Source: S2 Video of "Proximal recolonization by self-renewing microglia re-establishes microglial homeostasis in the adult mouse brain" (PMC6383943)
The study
The authors remove microglia from the adult mouse brain by feeding the CSF1R inhibitor PLX5622, return the mice to normal diet, and study the microglia present at different times afterwards.

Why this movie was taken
It is the treated half of a pair; S1 Video shows microglia from untreated control mice. The mouse is a heterozygous CX3CR1-eGFP/+ reporter, 3–3.5 months old at treatment, given PLX5622 diet for 2 weeks and then regular diet for 6 days. eGFP, shown here in greyscale, labels microglia. Imaging is in cortex of an acute 300-µm coronal brain slice, 50–100 µm below the surface, on an epifluorescence microscope with a 40x objective. Single panel; each frame is a projection of a z-stack (2-µm stacks per the caption, 1-µm steps per the methods). One frame per minute, 16 frames; the printed clock runs from 00:00 to 00:15 (minutes). The caption gives a 10 µm scale bar, but none is visible in the first and last frames.

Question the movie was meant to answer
How do the microglial processes behave over about 15 min at this stage, for comparison with untreated microglia?

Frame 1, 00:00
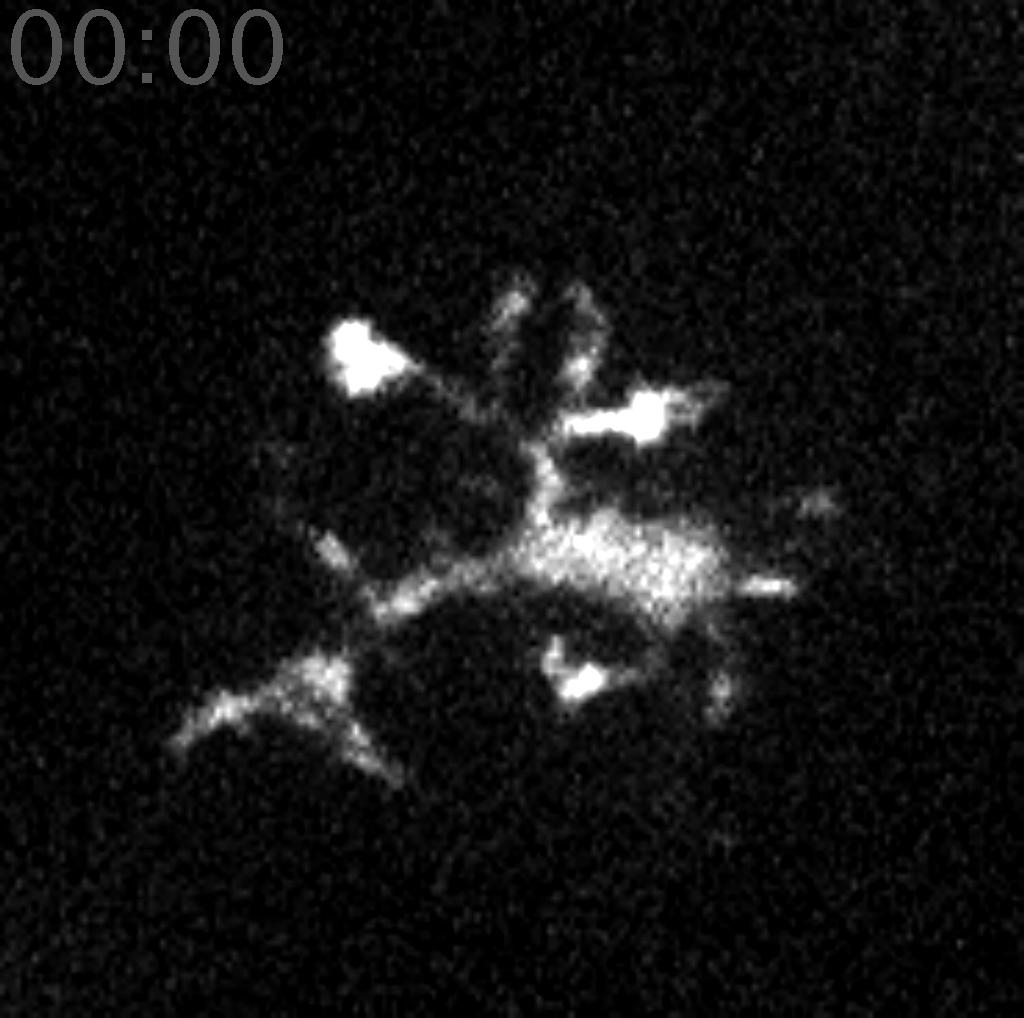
A single microglial cell fills this field, its cytoplasm labelled by eGFP expressed from one Cx3cr1 allele. Microglia in healthy cortex keep the soma nearly still while actin-driven processes extend, branch and retract within minutes, sampling synapses, vessels and extracellular signals such as ATP, which they sense through P2Y12. Their survival depends on CSF1R signalling, so PLX5622 kills most of them. Other work indicates that, once the drug is withdrawn, the few survivors proliferate and refill the tissue within days. At day 6 this cell is probably a new daughter or a survivor, and the movie asks whether its processes already move like those of an untreated cell.

For now the cell has an elongated soma and a few thick primary processes with limited branching, which fits an immature or reactive arbor. Several processes swell into bulbs or broad, forked ends, one of them on a thin stalk and brighter than the soma. These could be motile, lamellipodium-like tips, phagocytic cups or pooled cytoplasm; a still frame cannot separate them. Some pieces look detached, probably because their thin connecting links are too faint to detect. Slicing itself injures tissue and can activate microglia, so the untreated slice is the essential reference.

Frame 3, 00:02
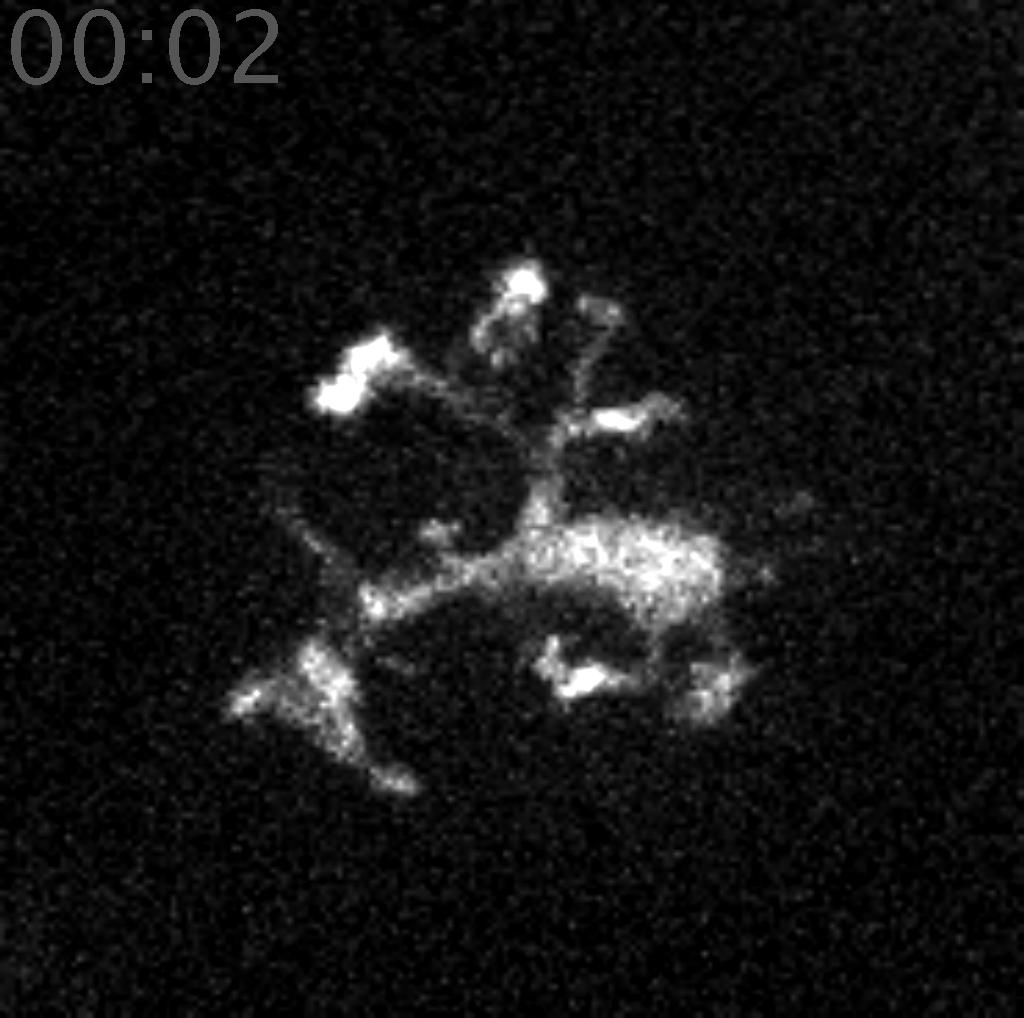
The microglial cell is remodelling most of its process tips within single minutes while the soma and primary trunks stay put, so motility is already running at day 6. Extension and retraction occur side by side. The forked end loses much of its outer arm, mostly in the first minute, and its other arm then lengthens slightly. The thick branch above the soma thins and, with its thin side branch, loses about half its eGFP signal. The tip below the soma's far end spreads into a broad pad, while the short process beside it swells, then nearly vanishes, by retracting or leaving the imaged depth. A side bud emerges from the long primary trunk and gains a knobbed tip.

Local actin assembly and disassembly probably drive this, without one shared attractant direction. The brightest bulb recasts itself as two lobes, which favours an active, lamellipodium-like tip over passively pooled cytoplasm. Another tip now encloses a dim centre, possibly a phagocytic cup or merely a folded sheet. The hooked tip below the soma barely changes, and its faint link to the cell now shows, supporting continuity.

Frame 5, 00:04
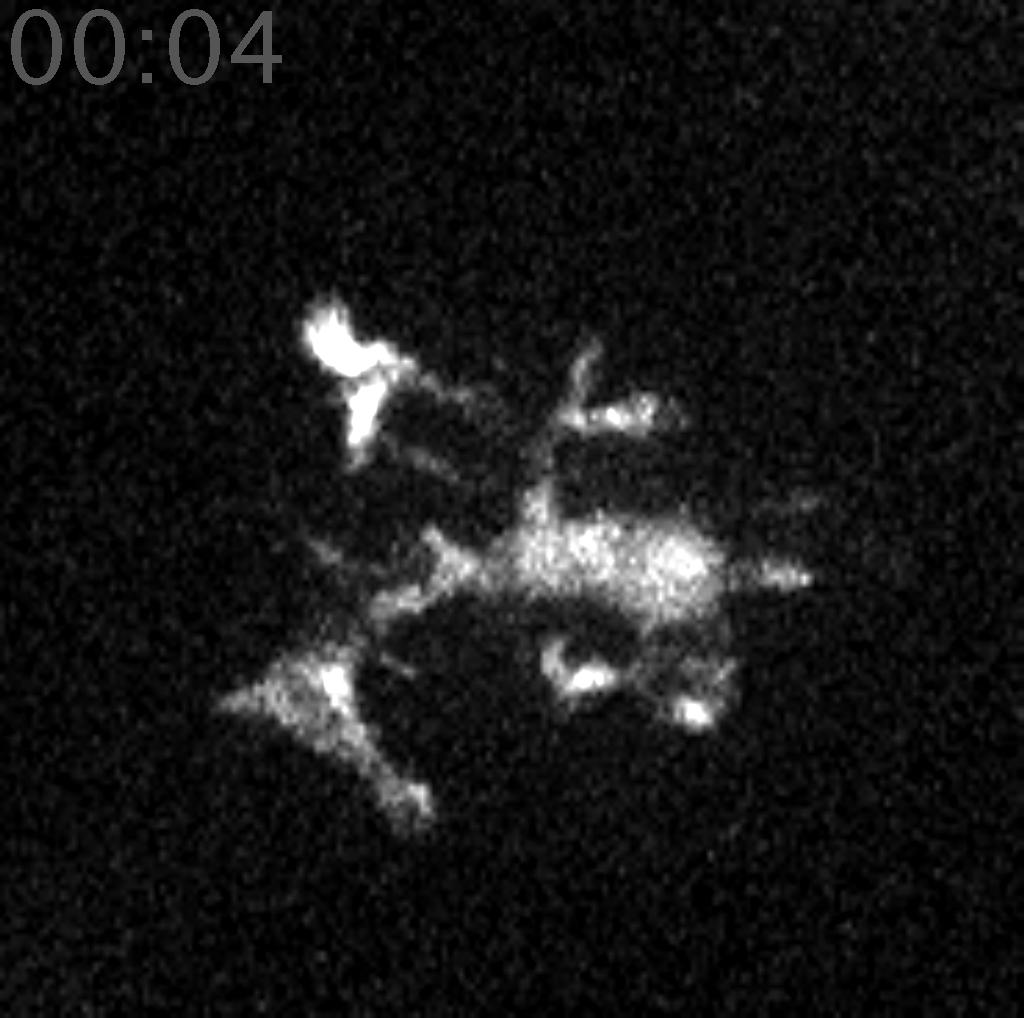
The microglial cell is trading one process tip for another while its soma stays in place, as expected of surveillance rather than migration. The tip with the dim centre collapses within a minute, leaving faint strands near the stalk of the brightest bulb, and then these fade too. No rounded cargo is seen moving toward the soma, so a completed engulfment has no support here; a transient folded sheet that retracted or left the imaged depth fits better.

As that tip disappears, the brightest bulb broadens, then splits into two thick arms pointing in different directions. Its eGFP signal rises by more than half, a gain about as large as the neighbouring tip's loss, so cytoplasm may have flowed across, though local growth would look similar. At the forked end the outer arm regrows as a webbed tip in the first minute and withdraws in the second, while the lower arm lengthens throughout. The short process at the soma's far end grows back where it had faded, mostly in the second minute, and the pad below it condenses to a bright spot. The thin knobbed branch shortens and the trunk's side bud loses its knob, while the hooked tip persists.

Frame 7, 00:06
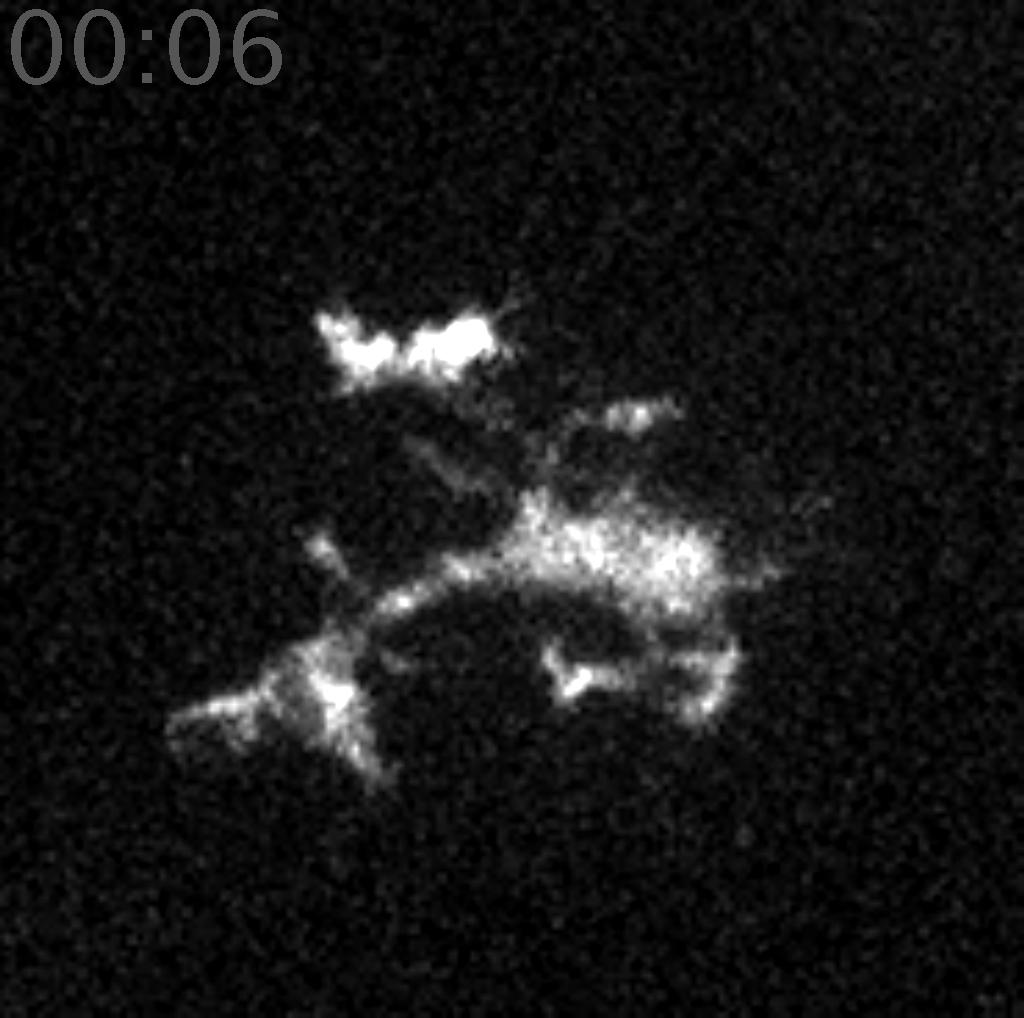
The microglial cell keeps redirecting its tips around an anchored soma and trunk, now by exchanging one arm for another within the same ending. The brightest tip draws its lower arm back into a rounded mass in the first minute while a bud emerges on the opposite side. By the second minute that bud is a thick lobe with a fine, filopodium-like thread, and the lower arm is gone. A faint strand running from that arm toward the soma outlasts it; this could be a second stalk or a separate process overlapping in the projection. The swap probably combines new actin protrusion with cytoplasm flowing in from the collapsing arm, though eGFP reports only cytoplasm, not actin.

The forked end makes a similar trade, mostly in the second minute: its outer arm regrows with a split tip as the lower arm shortens. Local competition for actin or membrane could link the two, but independent turnover would look alike. The trunk's side bud and the thin upper branch vanish within a minute. A fine process near the trunk's outer end, present since the start, also fades and then re-forms at the same place as a knobbed twig, so this site may be primed for protrusion. The soma's blunt process recedes and the hooked tip persists.

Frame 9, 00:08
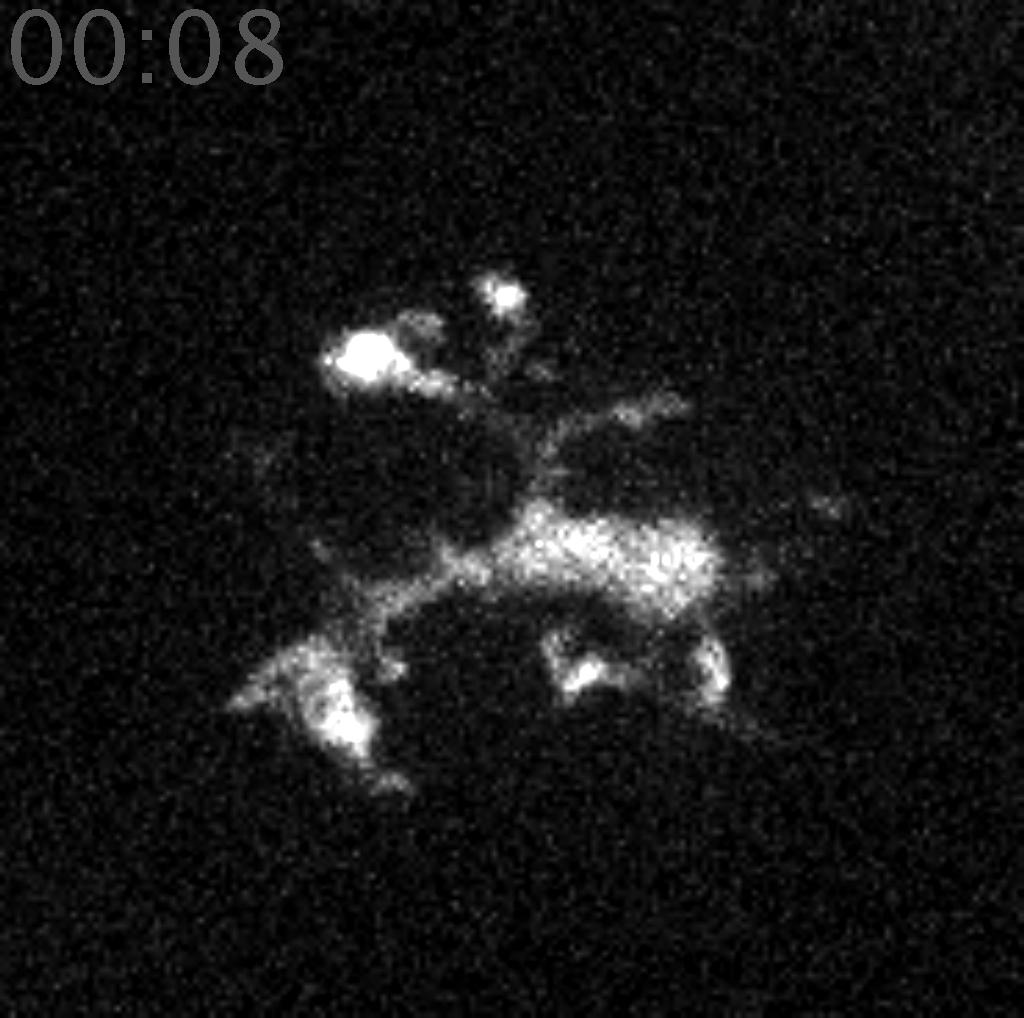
The microglial cell abandons the lobe it had just built, so a large protrusion can form and disappear within about two minutes. The brightest ending loses that lobe in the first minute as its other half swells into a compact bulb, consistent with cytoplasm draining back, though thickness and depth also affect eGFP brightness. A small knob then appears on a faint stalk and enlarges, almost exactly where the folded tip with the dim centre had been before it collapsed. The cell has therefore probably refilled an old process whose thin stalk remained, rather than probing a wholly new direction; the lobe's fine thread also pointed there and could have contributed. The bulb rounds up and sends out a dim side arm.

The forked end retracts its regrown outer arm, mostly in the first minute, while its lower arm thickens and gains a small hooked tip. The trunk's knobbed twig thins and nearly vanishes as a short hook forms on the opposite side, and the branch above the soma reaches its faintest state so far. With soma and hooked tip still steady, this looks like local trial-and-error probing that reuses some sites, with no evidence of a shared target.

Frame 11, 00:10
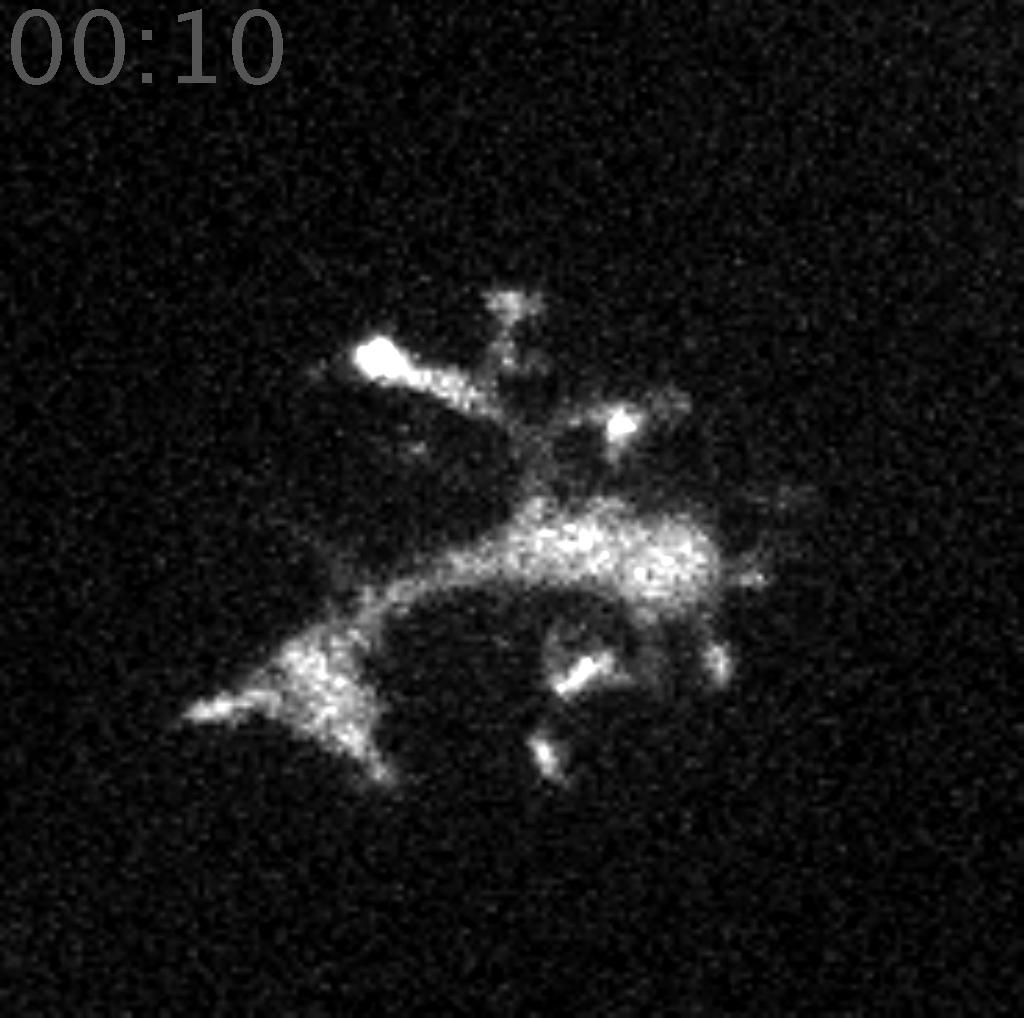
The microglial cell now remodels even the hooked tip below its soma, the most persistent ending so far, so that stability was only relative. The hook grows a short downward spur in the first minute, then its upward prong fades to haze and it condenses into a straight, bright bar. A separate bright piece appears beyond it in the second minute, probably continuous through a link too thin to detect, though it could have entered from another depth. Beside it, the process under the soma's far end shrinks. The trunk's outer twig swells into a bright knob in the first minute and is gone by the second.

The brightest ending loses its side arm, then its bulb shrinks while its stalk thickens. Cytoplasm moving back from bulb to stalk would explain both, but the ending's total eGFP signal also falls by about a quarter, so some probably leaves it or leaves focus. The neighbouring knob first grows, then flattens as a bright swelling forms on the upper branch; a transfer between them is not shown, and local swelling is as likely. The forked end re-extends its outer arm while its thick lower arm flattens into a broad web, probably a lamellipodium-like sheet. With the soma anchored, motility remains local probing.

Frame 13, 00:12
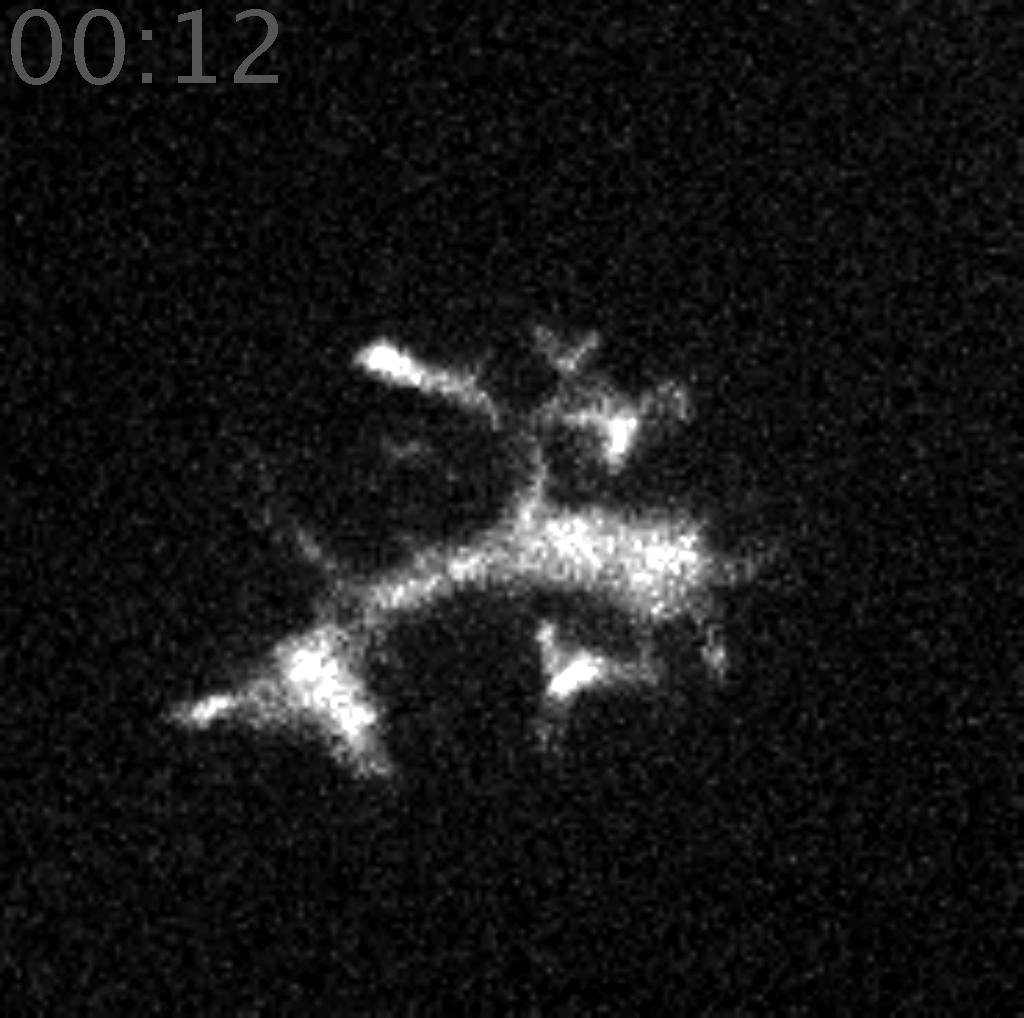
The microglial cell reverses itself within a minute at its forked end, where the two arms change oppositely. In the first minute the outer arm withdraws, the base brightens and the lower arm lengthens; in the second the outer arm regrows and the lower arm shortens and thickens. Repeating the earlier trade this way makes a shared supply of cytoplasm or membrane more plausible, but the forked end as a whole also gains signal, so that supply is not fixed.

Below the soma, the bar regrows its upward prong where the earlier one had faded, so the hook re-forms after a brief loss. The separate piece beyond it lengthens and a faint link to the hook appears, supporting the suspected continuity; it then shrinks to a stub. The stalked knob thins to a thread and disappears as the neighbouring branch spreads into lobes, then sharpens into a forked tip and a pointed arm. The trunk again extends a fine, filopodium-like process from the site of its earlier twig. The brightest ending slims and loses about another third of its signal. With the soma still anchored, turnover stays brisk after 12 minutes and shows no common direction.

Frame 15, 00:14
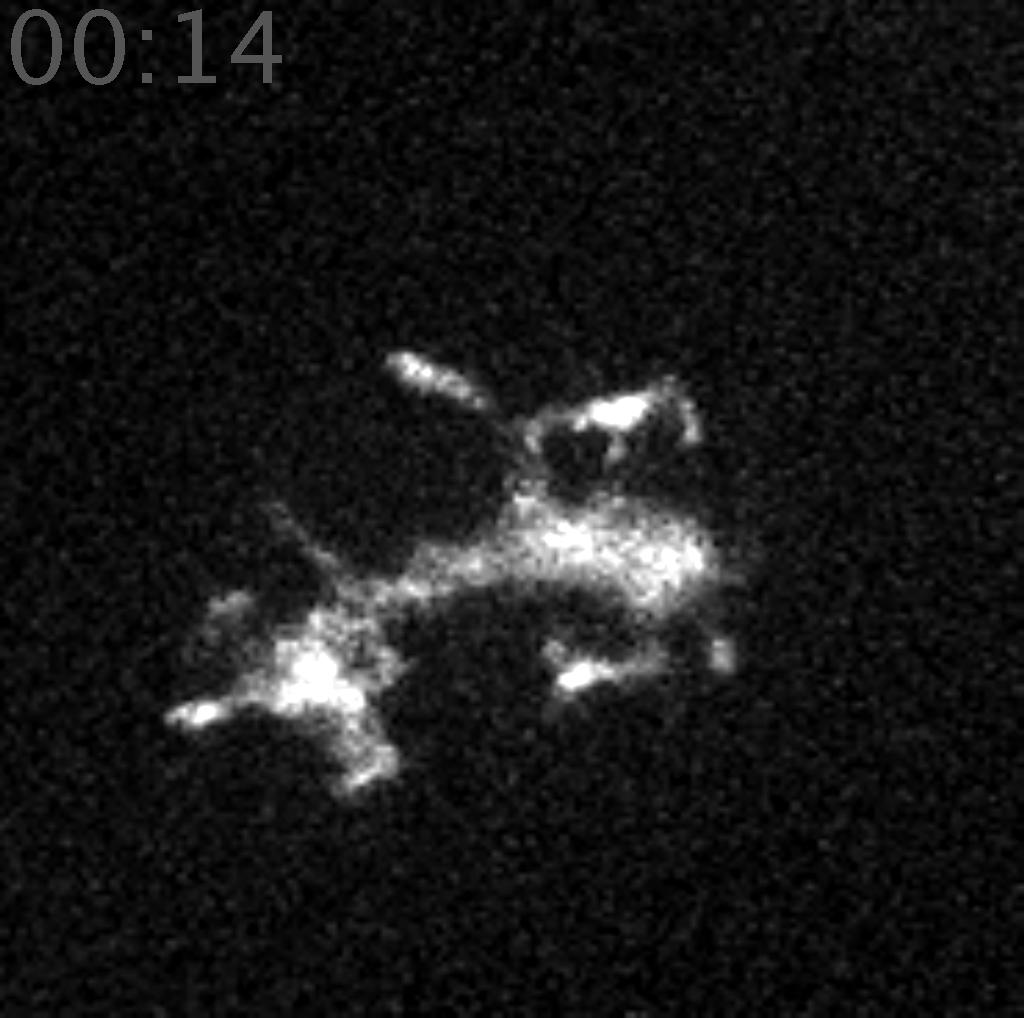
The microglial cell now expands several parts of its forked end at once, which weakens the idea that the two arms simply trade a limited supply. The outer arm thins as the base brightens in the first minute, then regrows with a bright tip, yet the lower arm stays extended and bends into a hook. A curved lobe appears beside the outer arm, and the base spreads toward the trunk into a loop with a dim centre. These are probably actin-driven ruffles or folded sheets; no visible cargo supports phagocytosis.

On the upper branch, the forked tip disappears while the pointed arm lengthens toward the soma. That arm then shrinks to a stub as the branch swells and its far arm curls downward, so contact with the soma, if any, was brief. The brightest ending shortens and dims, and the bar below the soma loses its outer stub. The trunk's fine process persists. Probing remains local, around an anchored soma.

